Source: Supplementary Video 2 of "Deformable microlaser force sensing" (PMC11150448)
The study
The authors use dye-doped oil microdroplets as tiny lasers. Deforming a droplet changes its laser spectrum, and the applied force is calculated from the spectrum rather than from images. They test this with an atomic force microscope, in tumor spheroids and in living Drosophila larvae.

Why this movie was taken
It is the imaging record of a short window within a roughly 30 min recording of one droplet in a third-instar Drosophila melanogaster larva, with spectra taken every second. The larva was anaesthetised with diethyl ether but its internal organs could still move. The droplet (oil with the dye C545T) was injected into the inter-visceral space. Single panel, grayscale differential interference contrast (DIC); no fluorescent marker is shown. The droplet is the small smooth sphere near the centre. The paper mentions cuticle with denticle bands, air-filled trachea and muscles in this region; other structures are not identified. Genotype is not stated for this movie. The stage was sometimes repositioned by hand during the long recording. 19 frames, printed clock 1577 to 1595 s, about 1 s apart. Scale bar 20 µm.

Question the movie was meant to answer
What do the droplet and the tissue around it do during this window, for comparison with the force read from the laser spectrum?

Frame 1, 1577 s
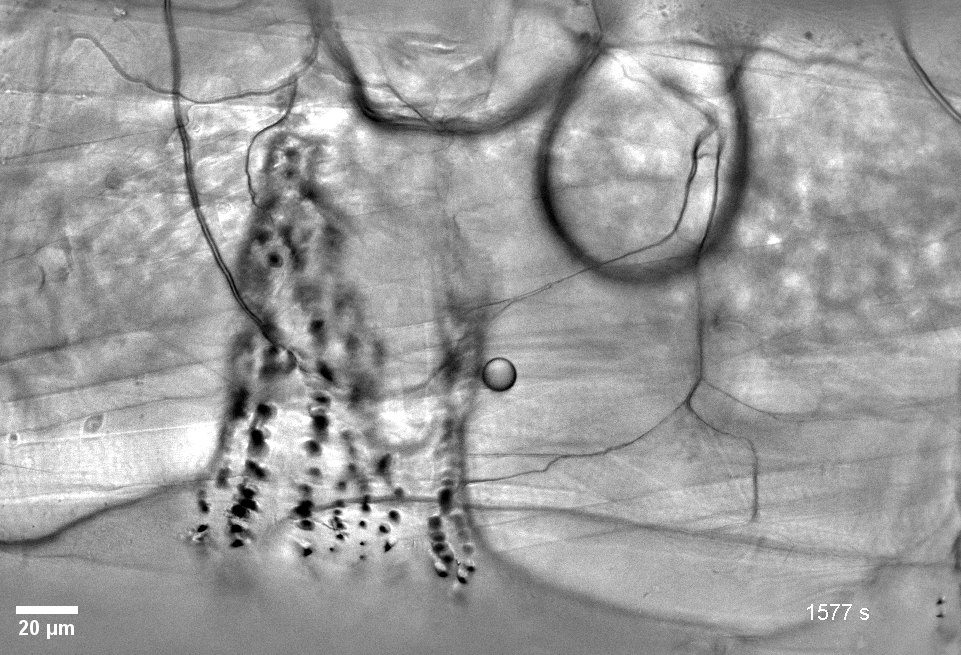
The droplet sits among the inner tissues of a third-instar larva, where body-wall muscles, tracheae and viscera share one hemolymph-filled cavity, so movement of one organ can push on its neighbours. The cuticle's denticle bands, seen here as rows of dark points, normally grip the substrate while segmental muscles contract in waves for crawling. Long, faintly streaked bands running lengthwise past the droplet are probably those muscles. Air-filled tracheae, dark because gas refracts light so differently from tissue, branch into fine tubes that carry oxygen to the tissue and serve as natural position markers. The mottled tissue beyond them may be fat body, and the large dark-rimmed round structure near the droplet is unidentified; it could be part of an internal organ or a bubble.

Ether suppresses crawling, but visceral muscle can contract on its own rhythm, and the experiment asks whether such movements load the droplet. Surface tension pulls the oil toward a sphere, so uneven stress must distort it. At about 11 µm across, the droplet looks round beside the denticle band, so any strain is too small to see here, though the laser spectrum could still detect it. One frame cannot show whether the tissue is moving.

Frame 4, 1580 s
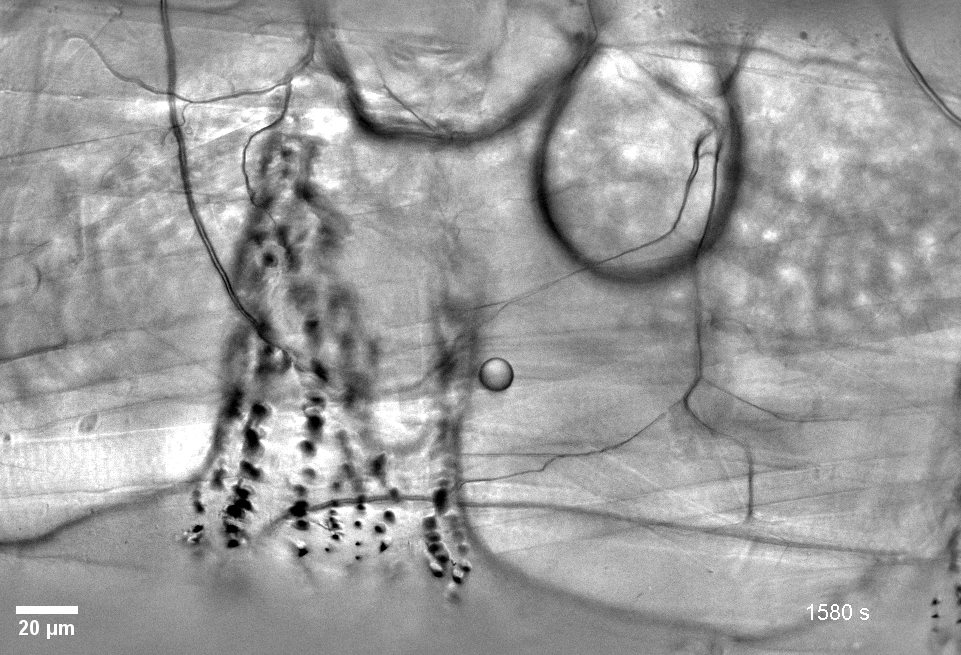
The larva's interior is moving despite the ether, though only slightly. The denticles, tracheae and dark-rimmed round structure all drift roughly 1-2 µm the same way along the body, and the droplet goes with them by about 1 µm. Motion shared by cuticle and interior could be residual body-wall contraction pulling the segment along, or a small shift of the whole animal or stage, so it says little about force.

The change that points to internal movement is local: the dark curved border beside the round structure pushes about 2-3 µm further inward, toward the level of the droplet, mostly after 1578 s, while the round structure's lower edge barely moves. A stage shift would not separate these neighbours. An organ probably slid or contracted there, perhaps gut, with the hemolymph and attached tissue yielding around it.

The droplet stays round, so any load reaching it is too small to distort its outline visibly.

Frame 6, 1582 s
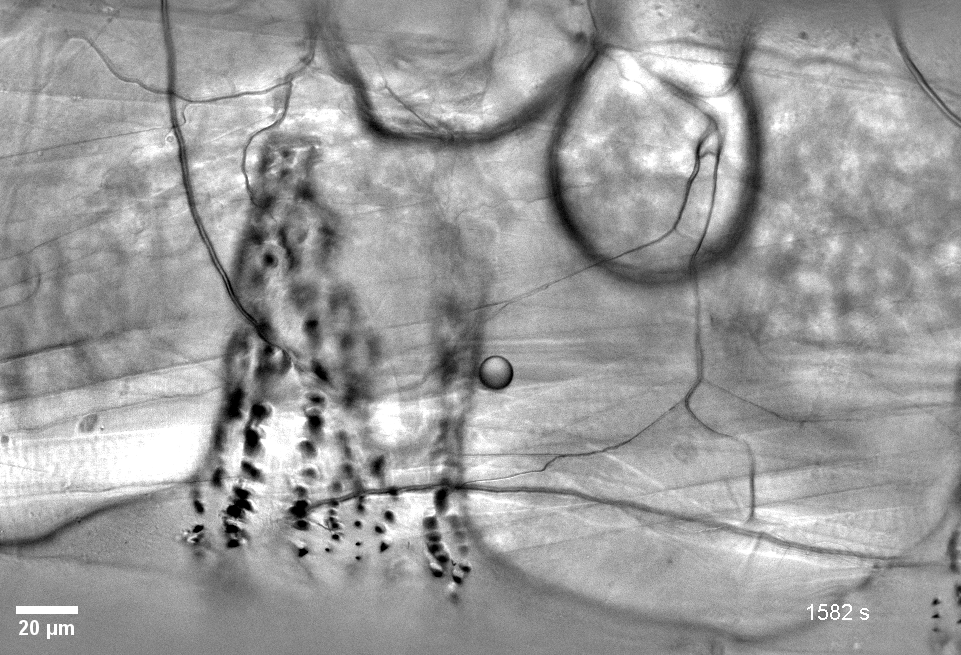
The internal organs are now sliding past a nearly stationary body wall. The denticles and the fine tracheal branches hold their positions, which rules out a stage shift as the main cause. Meanwhile the dark-rimmed round structure moves about 5 µm along the body at a fairly steady pace, and the curved border beside it shifts the same way by about 3 µm. The tracheae seen across the round structure do not follow it, so they probably lie in another layer, anchored to the body wall. Gut peristalsis or hemolymph displaced by a contraction elsewhere could drive this; a bubble carried by that flow would look similar.

Near the cuticle, a long dark strand, perhaps a trachea or the edge of a muscle, bows about 5 µm inward beside the denticles while its far end barely moves, so the deformation is local.

The droplet moves less than 1 µm and stays round. It seems to be held with the body-wall layer rather than carried along by the organs, though it could still feel small stresses.

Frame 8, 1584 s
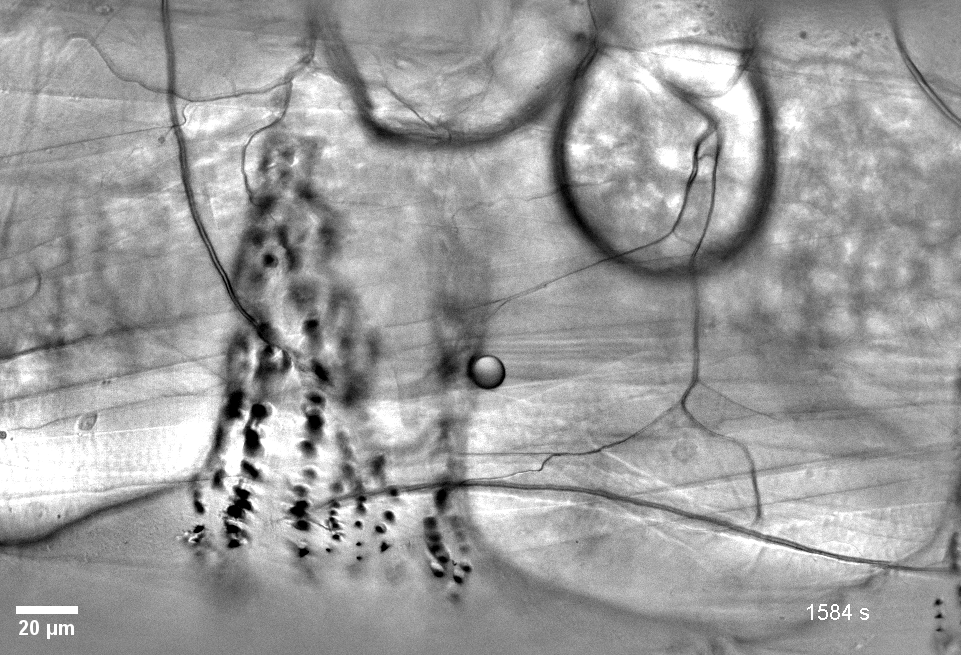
The droplet has now come loose from the body wall's frame of reference. It slides about 3 µm toward and partly over the neighbouring denticle row, mostly after 1583 s, while the denticles stay put. This weakens my earlier view that it is held with the body-wall layer; it more likely sits in a compliant, hemolymph-lubricated space between layers.

The tissue around it is shearing. The dark-rimmed round structure moves the opposite way by about 2-4 µm, and its lower edge draws back about 3 µm from the droplet's side. The nearest tracheal fork follows the droplet by only about 1 µm, while a branch tip closer to the cuticle swings about 2 µm the other way. A local muscle contraction, or hemolymph displaced by a shifting organ, could cause this; neither is directly visible.

The droplet remains round, so it was displaced without visible distortion. Displacement alone does not reveal force, since a freely carried droplet may bear little stress.

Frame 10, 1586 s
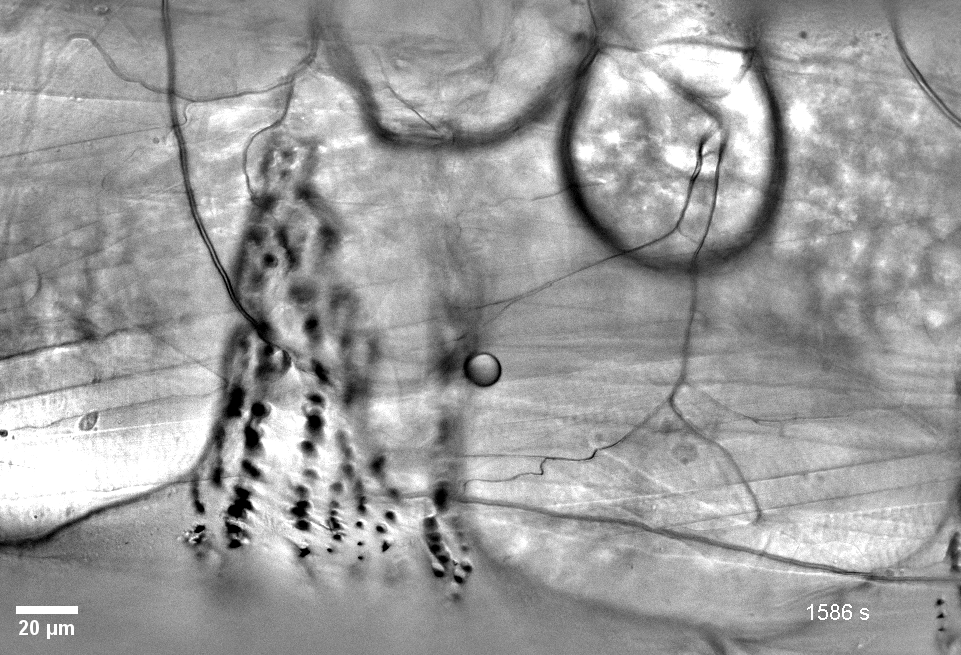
The layers inside the larva are shearing further, and the tracheal branch strains between them. Its fork moves about 4 µm toward the denticle row, mostly before 1585 s, while the upper loop shifts 1-2 µm the opposite way with the dark-rimmed round structure, which moves about 3 µm. One daughter branch straightens toward its stationary tip, while the branch toward the denticles becomes more zigzag, as if pulled taut and slackened respectively. The fork slides past a small oval body about 7 µm across, possibly a muscle nucleus, that stays in place with the denticles, so stage motion does not explain this.

The long strand near the cuticle shows the two dark walls of an air-filled tube, so it is probably a trachea. It moves outward by about 5-8 µm, reversing its earlier inward bow. Local tension or pressure has probably eased there, though an unseen muscle could also be pulling it.

The droplet continues only about 1 µm toward the denticles, stops by 1585 s and remains round. The fork, which had lagged about 2 µm behind it, now catches up. The two probably ride on the same compliant layer with some slack between them; visible tracheal strain nearby does not establish the load on the droplet.

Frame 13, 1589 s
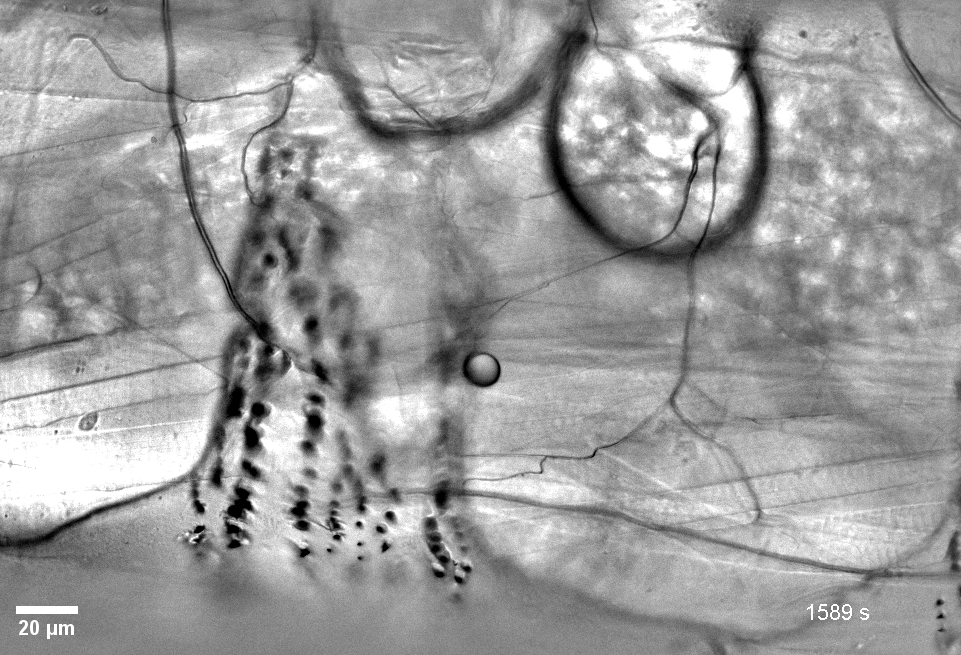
The deep tissue reverses its slide while the layer holding the droplet comes to rest. The dark-rimmed round structure first moves another 1-2 µm away from the denticle side, then after 1587 s runs back about 6-7 µm and draws its lower edge some 4 µm further from the droplet's level. The neighbouring curved border retreats about 3 µm too, so the two probably ride on one moving organ or fluid compartment. The mottled tissue, perhaps fat body, makes the same reversal and runs back about 8-9 µm with its pattern largely intact, so it is carried rather than reshaped. Such a reversal fits a gut contraction relaxing, or hemolymph flowing back, but one reversal does not establish a rhythm.

The tracheal loop and fork move only about 1 µm and the denticles stay put. The loop's earlier movement with the round structure was therefore not firm attachment.

The droplet barely moves and stays round: the intervening layers seem to absorb this shear, though stress too small to distort it visibly could still reach it.

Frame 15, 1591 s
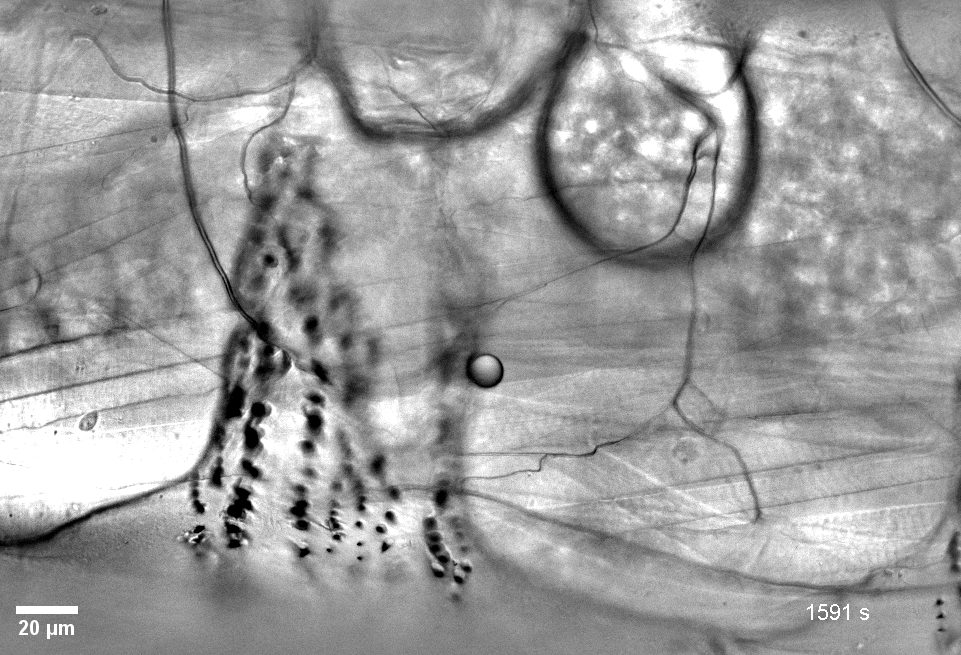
The deep organ layer keeps sliding back toward the denticle row while the shallower tissue begins to recoil the other way. The dark-rimmed round structure moves another 3 µm or so, faster before 1590 s than after, and its lower edge returns 2-3 µm toward the droplet's level, mostly after 1590 s. The neighbouring curved border follows by about 2 µm, supporting the idea that they share one moving organ or fluid compartment.

The droplet and tracheal fork each shift only 1-2 µm away from the denticles, the droplet only after 1590 s, opposite to the round structure, while the denticles and tracheal loop hold still. Elastic recoil of the tracheal branch and surrounding tissue could cause this, perhaps with hemolymph flow.

Near the cuticle, the long strand bows outward by roughly 7-9 µm, faster after 1590 s, while its end by the denticles stays put. Pressure from displaced hemolymph is a plausible cause, though an unseen muscle could also pull it.

The droplet stays round, so these movements cause no visible distortion.

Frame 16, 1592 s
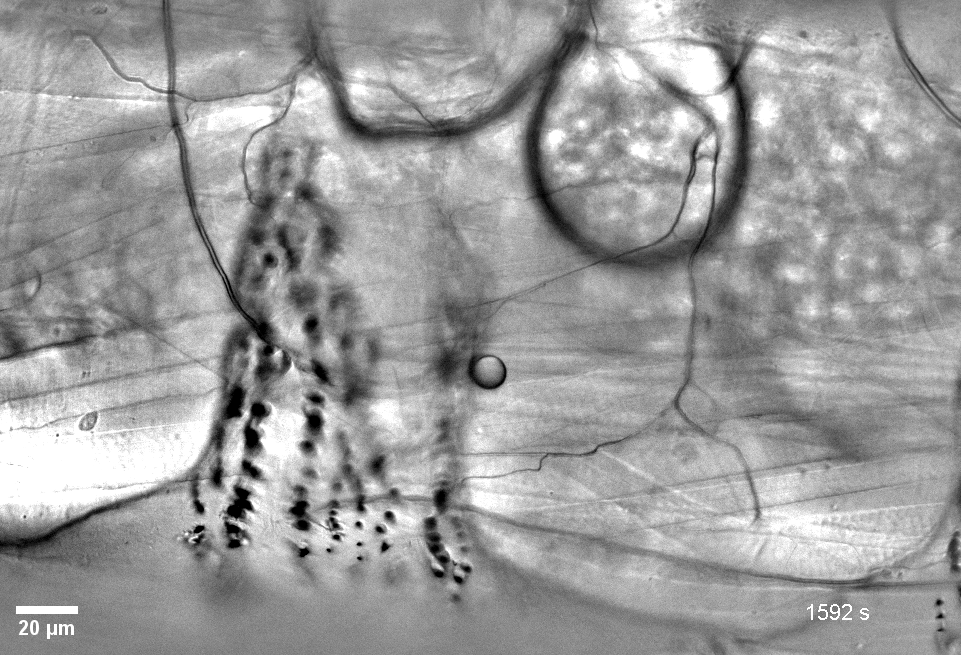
The deep tissue keeps sliding toward the denticle row, and its parts still travel together. The dark-rimmed round structure moves about 3-4 µm in one second with little change in shape, and the mottled tissue seen through and beside it moves the same way by roughly 3 µm. The flanks of the curved border also shift about 2 µm in that direction. All three are probably carried by the same visceral shift or hemolymph flow, which fits the idea that the border and round structure belong to one moving unit.

The overlying tracheal loop and fork stay almost still, as do the denticles, so the deep tissue slips beneath them without visibly dragging them.

Near the cuticle, the long strand's outward movement spreads to its denticle-side end, which held still before but now shifts about 4-5 µm. Internal pressure or muscle pull could explain this.

The droplet creeps about 1 µm further from the denticles and stays round, so its surroundings still yield, or transmit too little stress to deform it visibly.

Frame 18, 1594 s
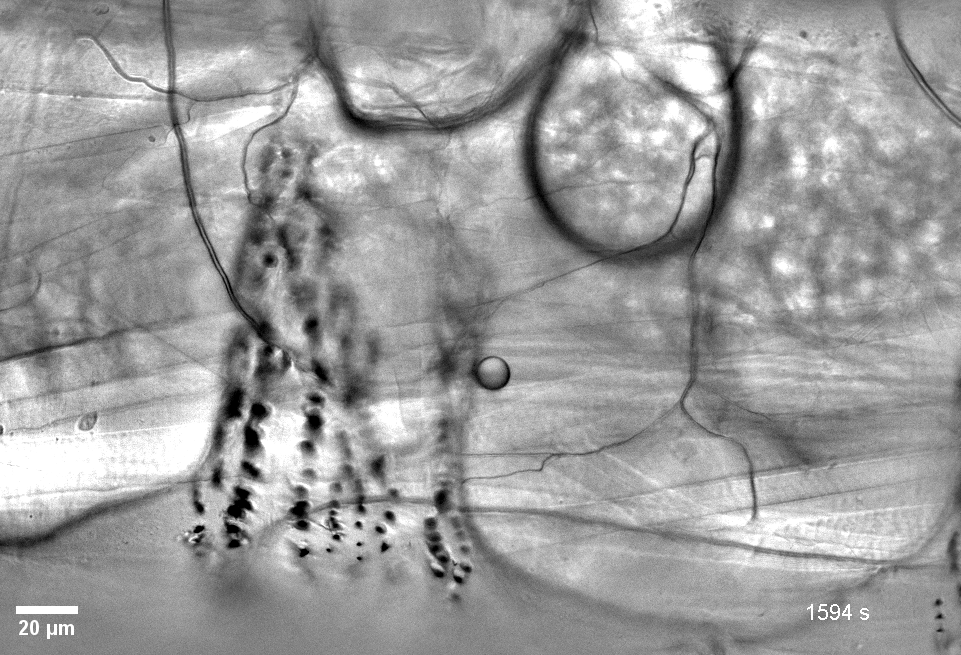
The round structure's slide toward the denticle row is slowing, but other deep tissue still moves fast. The dark-rimmed structure moves another 1-2 µm along the body, before 1593 s, and its lower edge rises by about 2 µm. The curved border also retreats about 2 µm, so the two may share the same pressure or pull even if they are not rigidly joined. A soft dark band beyond the tracheal fork, perhaps the margin of an organ pressed against the body wall, sweeps about 16 µm toward the fork. It outruns the mottled tissue, so it may mark a contact or fold travelling along the organ rather than tissue being carried.

The long strand near the cuticle swings back inward by about 6-8 µm along much of its length, reversing its outward bow. Falling hemolymph pressure or elastic recoil could explain this, as could an unseen muscle.

The droplet and tracheal fork each shift about 1 µm away from the denticles, which stay fixed, while the fork's outer branch tip moves about 1 µm the other way. The shallow layer is therefore straining rather than moving as one sheet. The droplet's outline remains round, so this gives no visible sign of a large load.

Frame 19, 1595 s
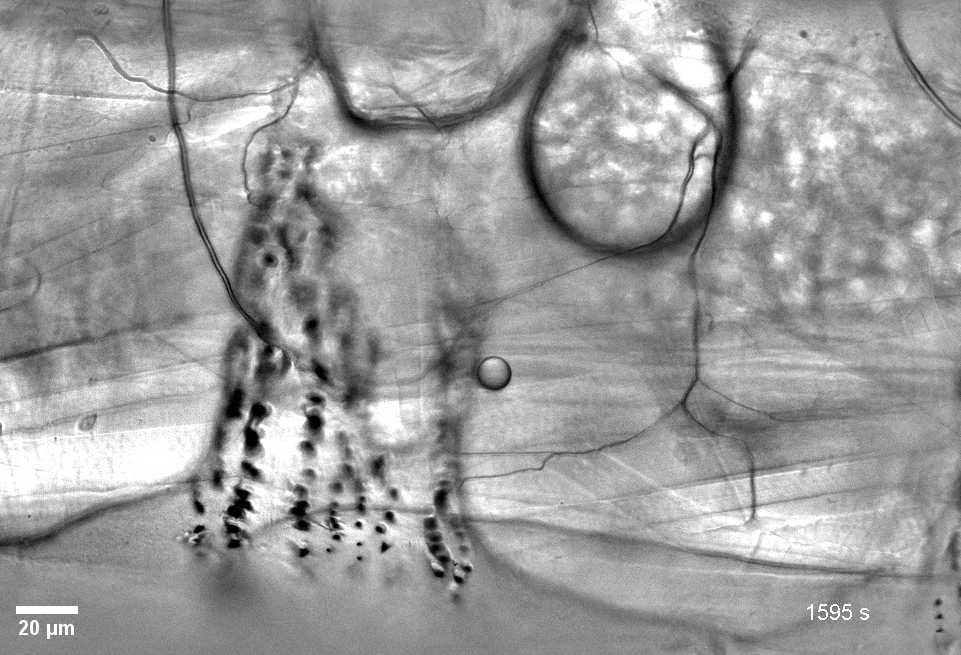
The deep tissue keeps withdrawing from the droplet's level while the tissue near the cuticle pushes outward again. The lower edge of the dark-rimmed round structure and the mottled tissue beside it both retreat about 1-2 µm, and the round structure still creeps about 1 µm toward the denticle row, so they are probably carried together. The dark band reaches the tracheal fork and lies behind it, so the moving organ margin has now come beneath the shallow tracheae.

The long strand moves outward by about 3-5 µm along its whole length, undoing part of its inward swing. Its repeated reversals suggest a flexible tube pushed by hemolymph pressure or pulled by muscle, though the timing shows no clear rhythm.

Just above the tracheal fork, a fine side branch shifts 1-2 µm away from the denticles and sharpens, while the fork and the outer branch tip barely move. With the denticles unchanged, this points to local movement in depth.

The droplet moves less than 1 µm and stays round. Across this window it moves among slipping layers without visible deformation; only the laser spectrum could reveal smaller loads.

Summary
The droplet sits in a soft, hemolymph-lubricated space between a body wall that hardly moves and internal tissues that slide. After a shared drift of 1-2 µm by about 1580 s, the denticles held still, so most later movement came from inside the ether-treated larva. The dark-rimmed structure and mottled tissue, probably deeper, slid away from the denticle side until about 1587 s, the round structure by about 14 µm relative to the denticles. They then reversed and kept sliding back through 1595 s, when the round structure was about 3 µm past its start. A soft dark band, perhaps an organ margin, swept back further and faster, reaching the tracheal fork by 1595 s.

The shallower layer followed a different course. The droplet jumped about 4 µm toward the denticles between 1583 and 1585 s, stayed there until 1590 s, and was nearly back by 1593-1595 s. The nearest tracheal fork moved as far but started about 1 s later and began returning earlier and more gradually, so the two probably share one elastic layer with some slack. A local muscle contraction and relaxation could explain this. The striations of one body-wall muscle beyond the fork are about 10% closer after 1583 s than before 1582 s (3.0 against 3.3 µm), which hints at shortening; but that muscle came into focus at the same time and its spacing had hardly recovered by 1595 s. The strand near the cuticle, probably a trachea, bowed back and forth without clear rhythm.

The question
Partly answered. Relative to the denticles, the droplet stays near its place until 1583 s, shifts toward them by about 4 µm by 1585 s, holds there to 1590 s, retreats through 1593 s and is within about 1 µm of its start at 1595 s. The surrounding tissue shears, most clearly in the tracheal branches at 1586-1588 s. The droplet stays round in every frame shown; across its 11 µm width, distortion below roughly 5% would be hard to see, and from 1584 to 1592 s the denticle row hides its nearer edge. The images therefore give timing and displacement, not force. If the shallow layer loads the droplet, the spectrum should change mainly during the two moves, about 1583-1585 s and 1590-1593 s, or stay shifted between them; smooth carriage could produce little change. No spectrum is shown here.

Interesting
1. The tracheal branch running toward the denticles folds into a zigzag by 1586 s and partly straightens by 1595 s. Fine tracheae may carry slack that protects them during muscle shortening. The shape change is clear; the function is a guess. Imaging labelled tracheae and muscle while stimulating motor neurons would test it.

2. Deep tissue and the droplet layer move in opposite directions both ways: apart in 1583-1585 s and again on the return after 1590 s. Two separate drivers, such as visceral and body-wall muscle, could explain this, or one contraction with hemolymph return flow. The deep stroke, about 8 s each way, is slower than the roughly 9-13 contractions per minute reported for one region of the larval midgut (PMC2933646), and only one stroke is seen. The opposite motion is clear, the cause uncertain. Calcium imaging in both muscle types, with tracer beads in the hemolymph, could separate these.

3. The round structure travels with nearby mottled tissue and keeps a smooth outline. It could be a gut loop, a fluid compartment or a bubble; my confidence in any one is low. Optical sectioning with gut, fat-body and membrane markers would identify it.

